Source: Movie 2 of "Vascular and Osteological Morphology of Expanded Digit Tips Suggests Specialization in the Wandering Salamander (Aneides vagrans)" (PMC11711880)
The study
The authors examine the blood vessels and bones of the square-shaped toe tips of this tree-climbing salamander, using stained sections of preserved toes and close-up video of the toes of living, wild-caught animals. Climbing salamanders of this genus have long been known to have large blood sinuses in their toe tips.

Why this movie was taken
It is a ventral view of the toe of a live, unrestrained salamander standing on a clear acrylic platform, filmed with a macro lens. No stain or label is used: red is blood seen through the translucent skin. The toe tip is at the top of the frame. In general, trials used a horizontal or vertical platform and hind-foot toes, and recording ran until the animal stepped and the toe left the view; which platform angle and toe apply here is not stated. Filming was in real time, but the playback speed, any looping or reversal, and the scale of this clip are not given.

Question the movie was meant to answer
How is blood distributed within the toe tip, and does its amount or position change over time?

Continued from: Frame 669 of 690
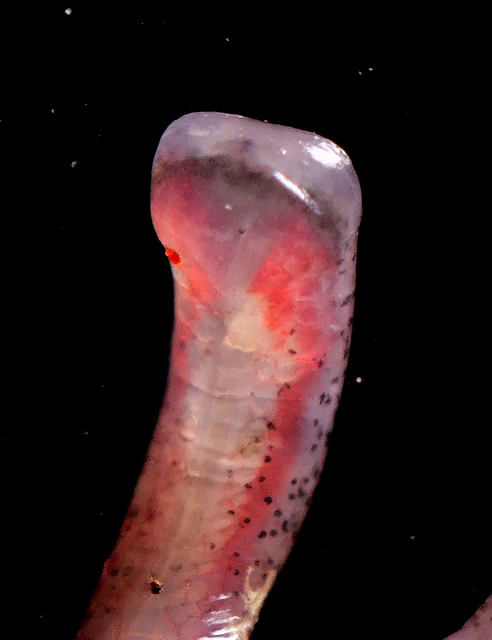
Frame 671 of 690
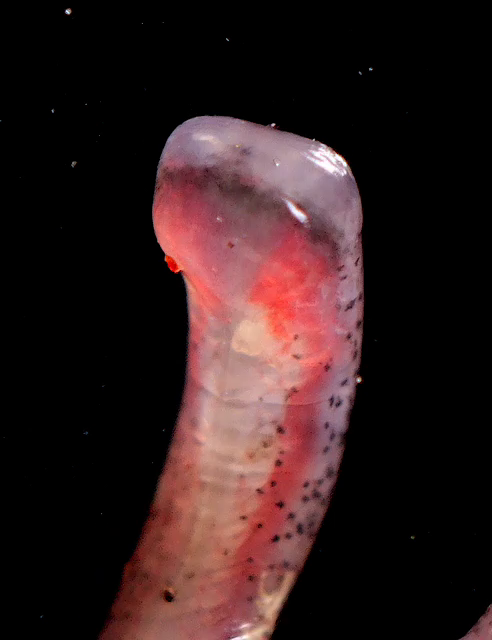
The salamander keeps rolling its toe about the long axis, now while drawing the whole digit back toward the foot, so the pad is probably peeling or sliding free. The central mark moves toward the spot's side and back, while the shaft sweeps the other way and the neck bends more sharply. Small rounded outlines on the shaft's ventral skin fade at the same time, perhaps as skin loses contact with the acrylic, but clearance beneath the pad cannot be seen. The orange-red spot now stands out in profile from the skin, which favours an attached or embedded body, possibly a mite, over pooled blood.

Blood remains in the pad as it turns. Both blushes stay strong, the spot's side looks more saturated, and the narrowed centre is pinker than before. Easing pressure may be letting blood spread, but the roll also brings the flank vessel, now broader and redder, further into view, so extra volume is unproven. Detachment has not visibly drained the sinus.

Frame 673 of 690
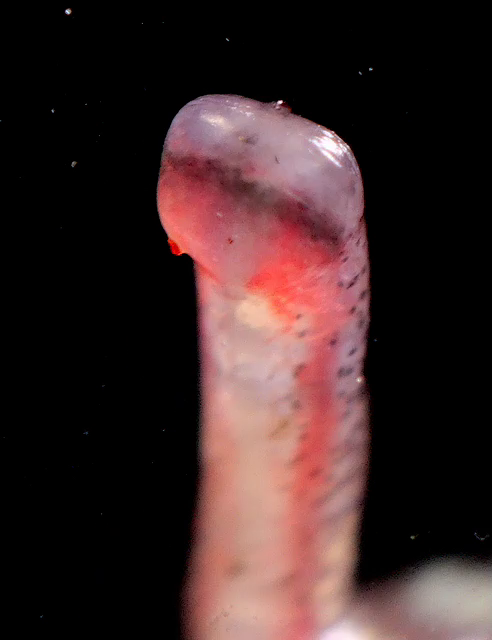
The salamander is now lifting its digit base first, with the pad the last part close to the platform. The shaft swings from bent to nearly straight, and its skin blurs progressively toward the foot while the pad's marks stay crisp. Slanted streaking of the shaft's pigment shows fast movement, but the graded loss of focus points to the shaft also rising out of the focal plane. This supports the earlier reading that the shaft's skin was leaving the acrylic. The pale tissue at the pad's base and the distal margin shift toward the tip, ending the drawback, while the central mark barely moves; the pad is thus probably tilting as it peels, although its own clearance remains unseen.

Blood stays in both blushes through this rapid lift, and the flank vessel remains broadly red. Some redness now borders the dark band across the distal pad, perhaps blood spreading as pressure falls, but tilt could also expose or concentrate it. Nothing shows drainage before release.

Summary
The salamander's toe tip behaves as a compliant, perfused blood space whose visible volume probably depends on arterial inflow, venous outflow and pressure on the pad. At frame 1 the pad is pale, with blood mainly in two patches at its base. A vessel along the flank opposite the orange-red spot fills as a front advancing from foot to pad, and denser streaks of blood travel toward the pad along both flanks, while blood in the basal patch opposite the spot streams away from the tip. The pad reddens slowly along the spot's side from before frame 85, clearly by 169. The opposite side begins near 295 and is broadly filled by 509, leaving a grey centre. The rise is gradual, without clear pulses, starts before any visible movement and levels off near 577–593.

From about frame 353 the shaft makes small shifts behind a planted pad, reversing direction more than once. Stronger pulling from about 597 blanches the pad partly: by 649 its strongly reddened area has fallen by about half opposite the spot and a quarter on the spot's side, while the base first gains and then fades. Pale streaks appear with this shear. The pad slips near 649, grips again, rolls from 667 with a broader blush, and the shaft rises by 673. By 675 the toe is gone and only the platform remains. Real elapsed time is unknown.

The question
The movie answers this largely for distribution and change, but not for mechanism. Blood lies in two lateral regions continuous with basal patches, around a paler centre, and both its extent and position change. Frames 1, 295 and 509 show filling best, because the pad hardly moves: an almost empty pad fills first on one side, then on both. Frames 593–649 show partial blanching under shear, with the caution that folded skin may hide some blood. The broader redness just before departure (669–673) could be added volume or rotation of the skin, so it is weaker evidence. Travelling streaks reveal direction in some vessels, inward along the flanks and probably outward through at least one basal patch. Redness gives neither absolute volume nor pressure, and one toe cannot show whether filling is actively controlled, helps release or recurs before every step.

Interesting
First, one side fills well before the other (frames 85–509), although blood is carried toward both. Separate compartments, uneven contact pressure or different vessel tone could explain this. The asymmetry is clear here; its cause is not. Filming contact area and redness together over repeated steps, then sectioning the same toes, would test it.

Second, filling comes with faster flow on one side: along the spot's flank, streaks of blood move toward the pad about three times as fast per frame at 361–411 as before 209. That favours increased supply over blocked drainage alone, but the vessels are not identified. Faster close-up filming of both flanks and patches, matched to sections, would show which are arteries and veins and whether inflow changes before each step.

Third, the pad pales while it is pulled, and pale streaks appear as it is sheared and fade as it rolls (frames 597–669). The streaks are probably epidermal pleats, as the study's companion film of another toe tip shows similar folds coming and going with movement; strands tethering skin to bone remain possible. Whether shear empties the sinus or pleats merely cover it is open. Controlled shear of a toe with optical coherence tomography could separate them.

The compact orange-red spot, which stays fixed as blood redistributes and stands out in profile at 671–673, may be a mite larva such as *Hannemania*; debris remains possible, and close microscopy would tell.

